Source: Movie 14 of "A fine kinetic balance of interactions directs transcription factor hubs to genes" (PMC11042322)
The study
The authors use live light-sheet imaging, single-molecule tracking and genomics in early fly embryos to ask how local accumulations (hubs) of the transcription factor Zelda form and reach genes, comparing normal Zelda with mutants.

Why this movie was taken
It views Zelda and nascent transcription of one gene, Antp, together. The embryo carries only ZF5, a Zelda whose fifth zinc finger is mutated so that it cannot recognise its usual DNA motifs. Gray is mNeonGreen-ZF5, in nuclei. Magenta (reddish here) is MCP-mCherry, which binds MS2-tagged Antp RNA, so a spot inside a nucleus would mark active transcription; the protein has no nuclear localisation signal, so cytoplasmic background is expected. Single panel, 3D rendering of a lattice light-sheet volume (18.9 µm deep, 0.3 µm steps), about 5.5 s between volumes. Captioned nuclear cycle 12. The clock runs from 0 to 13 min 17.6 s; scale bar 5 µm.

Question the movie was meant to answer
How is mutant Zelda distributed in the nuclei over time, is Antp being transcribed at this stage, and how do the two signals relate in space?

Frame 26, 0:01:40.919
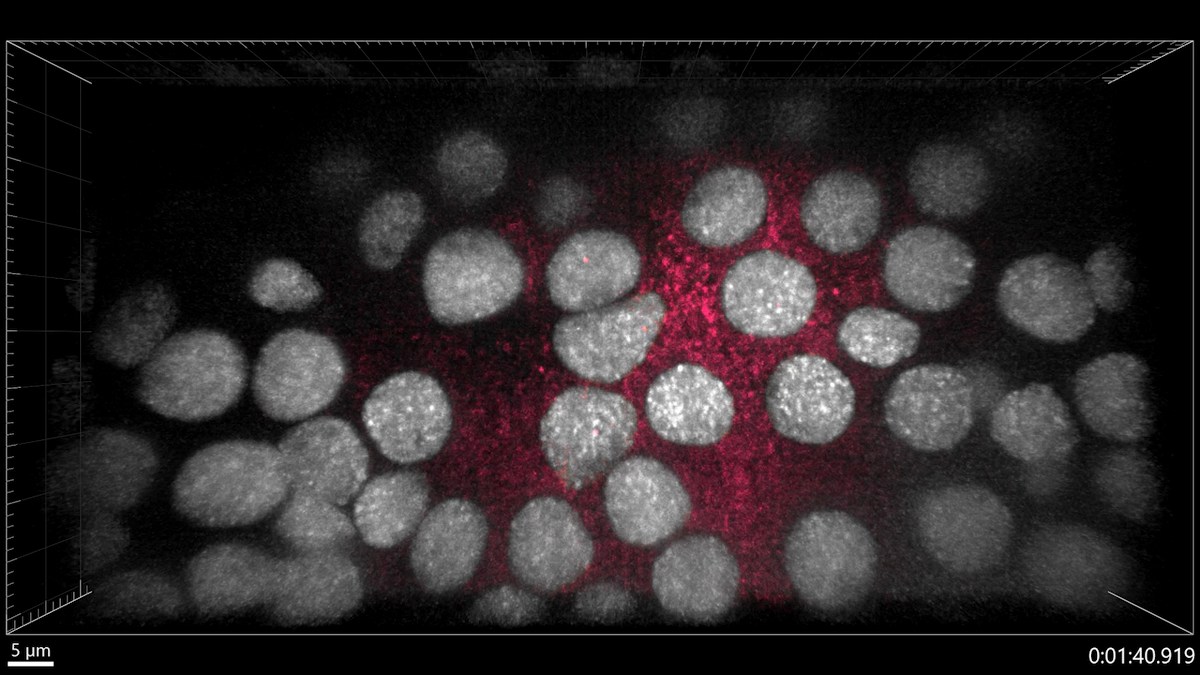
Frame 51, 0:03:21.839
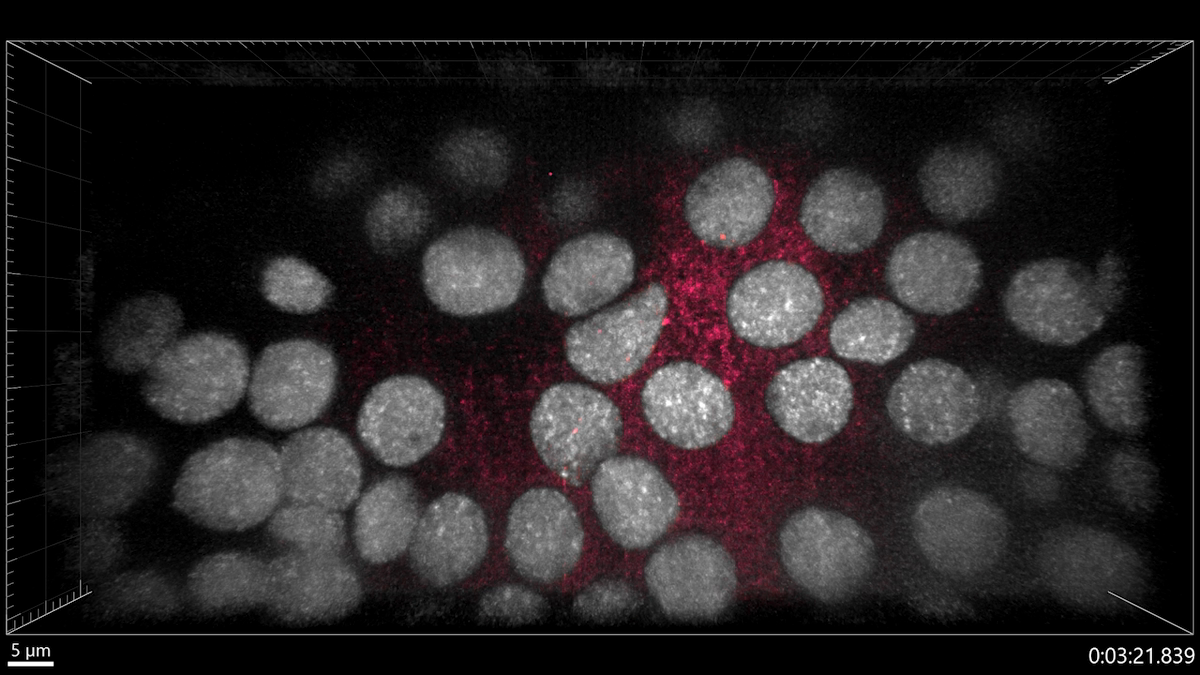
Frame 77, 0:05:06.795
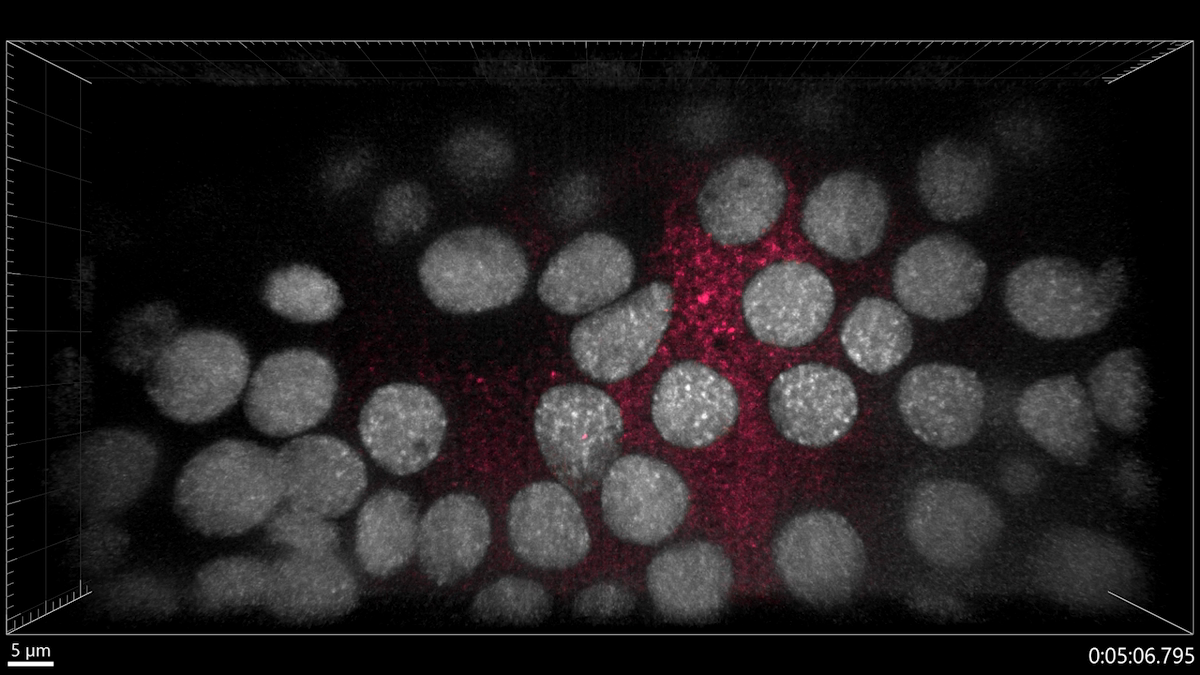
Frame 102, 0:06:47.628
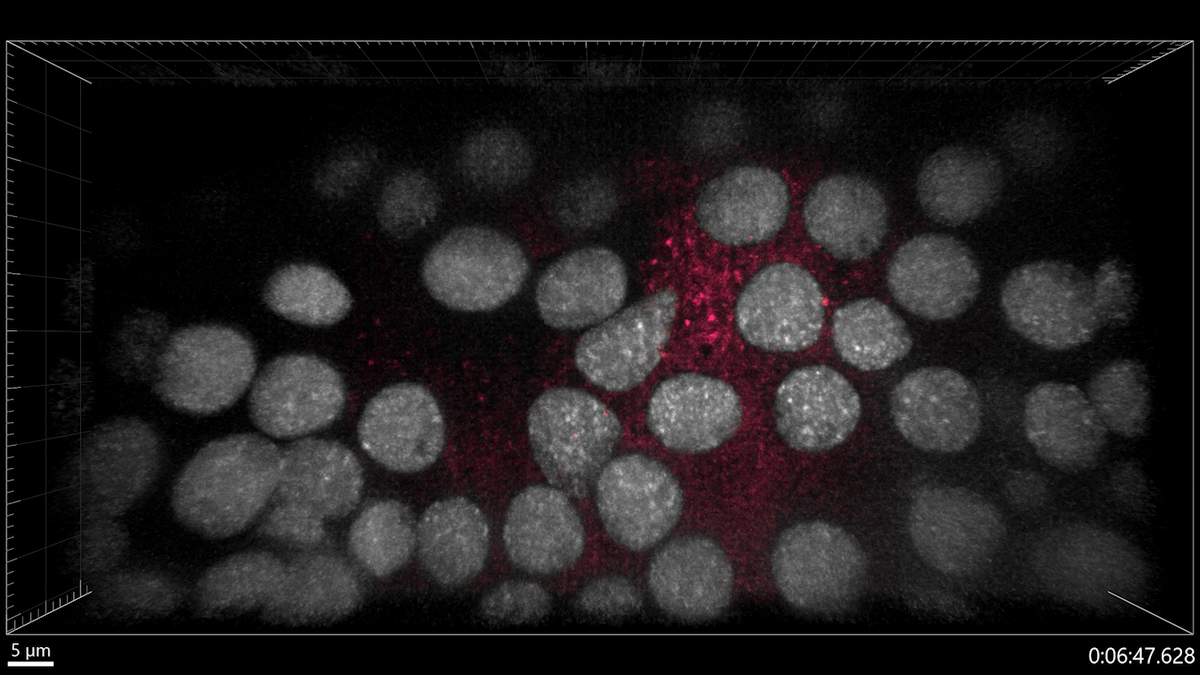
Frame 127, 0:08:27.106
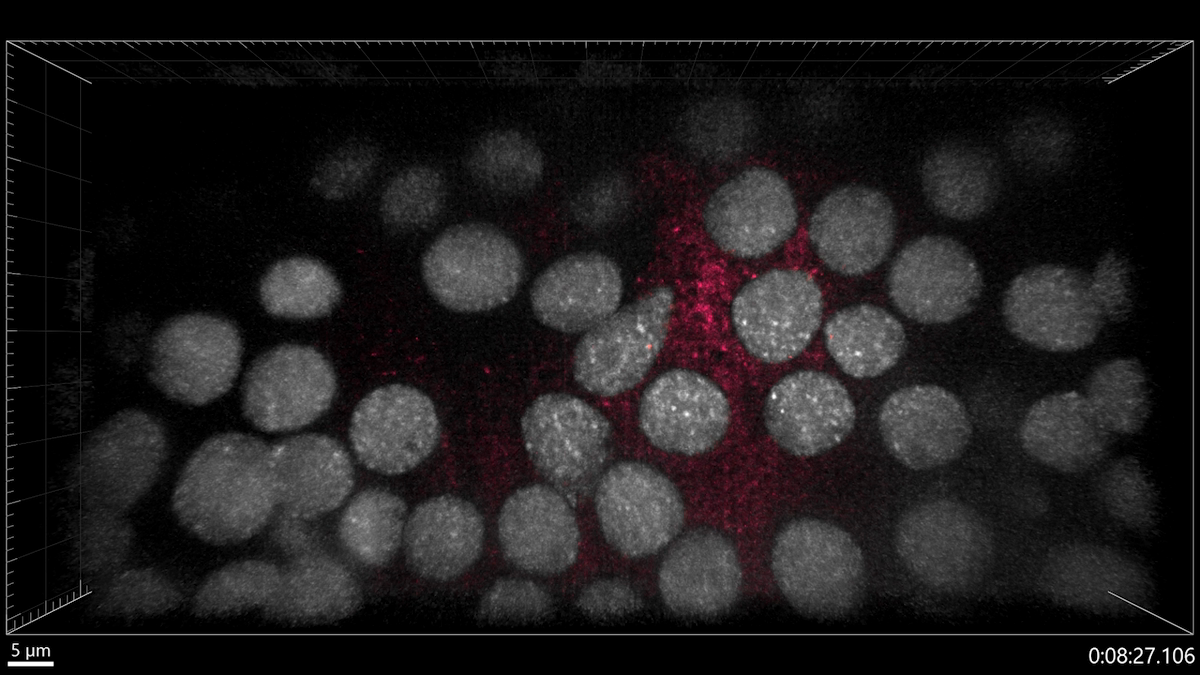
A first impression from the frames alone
Antp spot goes out too abruptly for polymerase run-off along a very long gene. Seen: the spot is clear at 4:10 and gone by 4:34, and the notes place the loss at about 4:18 after minutes of signal. Similar quick losses and returns occur in the small and wedge-shaped nuclei. Established: Antp is an unusually long transcription unit, and fly polymerase moves at a few kilobases per minute at most. Inference: if the MS2 loops lie near the 5' end, RNA made before initiation stops should keep the spot visible for many minutes. A loss within seconds would point to premature termination, co-transcriptional removal of the loops, or a locus leaving the detectable depth, rather than simply the end of a burst. The insertion site is not given, so this is conditional.

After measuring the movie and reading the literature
Antp spot vanishes fast, then flickers back
In one fly nucleus a spot marking active Antp gene copying drops out of view within seconds and flickers back over a minute later, but the movie hides any red dimmer than the gray beneath it, so it cannot show whether gene copying was cut short.

The test that would decide this finding cannot be run: the position of the MS2 loops was not found, and the rendering gives neither depth nor red intensity beneath gray. What follows concerns one spot in one nucleus.

The disappearance is real in the pixels. After removing repeated frames, the Antp spot is visible in 45 of 45 distinct volumes up to 4:14 and absent in 11 of 11 from 4:18 to frame 80. It is not an imaging dropout: gray at the site is unchanged and a spot in the pointed nucleus continues at full strength.

What it says about RNA is weaker than it looks. Inside nuclei, red is drawn only where it exceeds the gray Zelda signal. The spot stood at about 200 display units over a floor near 120, with typical jumps of 40 between volumes, so a fall of 30-40% would erase it. Allowing for hidden values, the decline fits anything from instantaneous to about 45 s and disfavours a minute or more, under a simple noise model. A genuine, sustained fall is supported; a total loss within one volume is not.

The aftermath also counts against a clean switch-off. The spot is back at frame 83 at nearly its old brightness, gone, back, and gone again. No comparable red peak appeared elsewhere in the nucleus in 44 volumes, so the returns belong to this locus. RNA synthesis and loss cannot plausibly follow that rhythm (inference); detection limits or motion in depth can, and tagged RNA may have persisted unseen. Against this reading, the spot was never missed in its 45 earlier volumes.

The event is isolated. A strict abrupt-loss test finds it in 1 of 4 ending tracks here, 0 of 11 in Movie 13 and 0 of 4 in Movie 16, too few to compare genotypes. Other nuclei show fluctuating spots, and the pointed nucleus fades over more than a minute.

Antp is indeed about 100 kb (Fig. S8A), and by established elongation rates a full transit takes tens of minutes. With 5' loops, a complete rapid loss would be puzzling. With intronic or 3' loops there is no paradox: signal loss by splicing or cleavage is known. The paper cites Batut et al. 2022 for the line, which I could not read, and I found no spot-lifetime analysis in it; dropped MS2 points are interpolated.

I favour an ordinary fall of a modest nascent RNA signal, sharpened by display masking (about 50%); loop removal and depth motion are each about 15%, and premature termination, about 7-8%, is unproven.

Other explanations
1) Loops removed co-transcriptionally because MS2 is intronic, or 3' loops followed by ordinary cleavage: about 0.15. For: Antp spans about 100 kb and is mostly intron in Fig. S8A. Untested: the line is attributed to Batut et al. 2022 with no position in the passages read. Either placement would refute the first reader's premise.
2) Locus moving in depth or leaving the volume: about 0.15. For: the spot drifts within the nucleus over the preceding minute (strip), and quick returns fit motion. Against: local gray unchanged, nucleus stays in view. Untested: z cannot be recovered from a rendering.
3) Premature termination or early release of nascent RNA: about 0.08. For: very long gene, fall probably under about 45 s. Against: needs 5' loops and a complete loss, neither shown; the spot returns almost at once to near full brightness; one allele in one nucleus.
4) Global artefact (laser, bleaching step, repeated frame): under 0.03. Neighbouring spots persist through the same volumes; repeats were removed. Red dimming over the movie is strong (mean excess 10.6 -> 2.3) but smooth.
5) Hidden by a brighter Zelda hub: about 0.02. Green at the measured pixel was 138 and 128 just before and 124 and 129 just after; one later volume reached 145.
Remainder (about 0.07): none of these.

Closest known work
Nearest opened: PMC8162642 (passages): live MS2/PP7 in fly embryos; signal falls by transcript cleavage after initiation stops, and uncorrelated measurement noise is separated. Same: nascent-spot decline and noise. Differs: short reporter, calibrated data. 
PMC4210818 (opened, passages): in human cells, intron-tag fluorescence is lost by splicing before or after release. Differs: beta-globin, two colours.
PMC8906543 (opened, passages): fly embryo nascent sequencing; some introns spliced immediately, long introns recursively. Differs: no imaging.
PMC11701513 (opened, passages): intronic MS2/PP7 tags in flies; signal expected before the intron is spliced. Differs: other genes.
PMC8302612 (abstract only): fly bursting from seconds to minutes.
Batut et al. 2022 was not found and not read.
Left as new: only that one Antp-MS2 spot in one ZF5 nucleus falls below display threshold quickly and flickers back; no new mechanism.

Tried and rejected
Whole-nucleus watershed tracking merged the oval nucleus with neighbours (areas near 8,000 px) and its trace later coincided with the wedge's; discarded for a spot track with local gray. First cross-movie linker counted cytoplasm as nuclear spots in Movie 13 (967 tracks); replaced by a cytoplasm-excluding version. One early crop showed the small right-hand nucleus, where no spot is seen at these times. Global dropout, gray increase and random red noise were tested and rejected. A decline of 66 s or longer was tested and disfavoured. Not possible here: z-position, unmasked intensity, MS2 position.

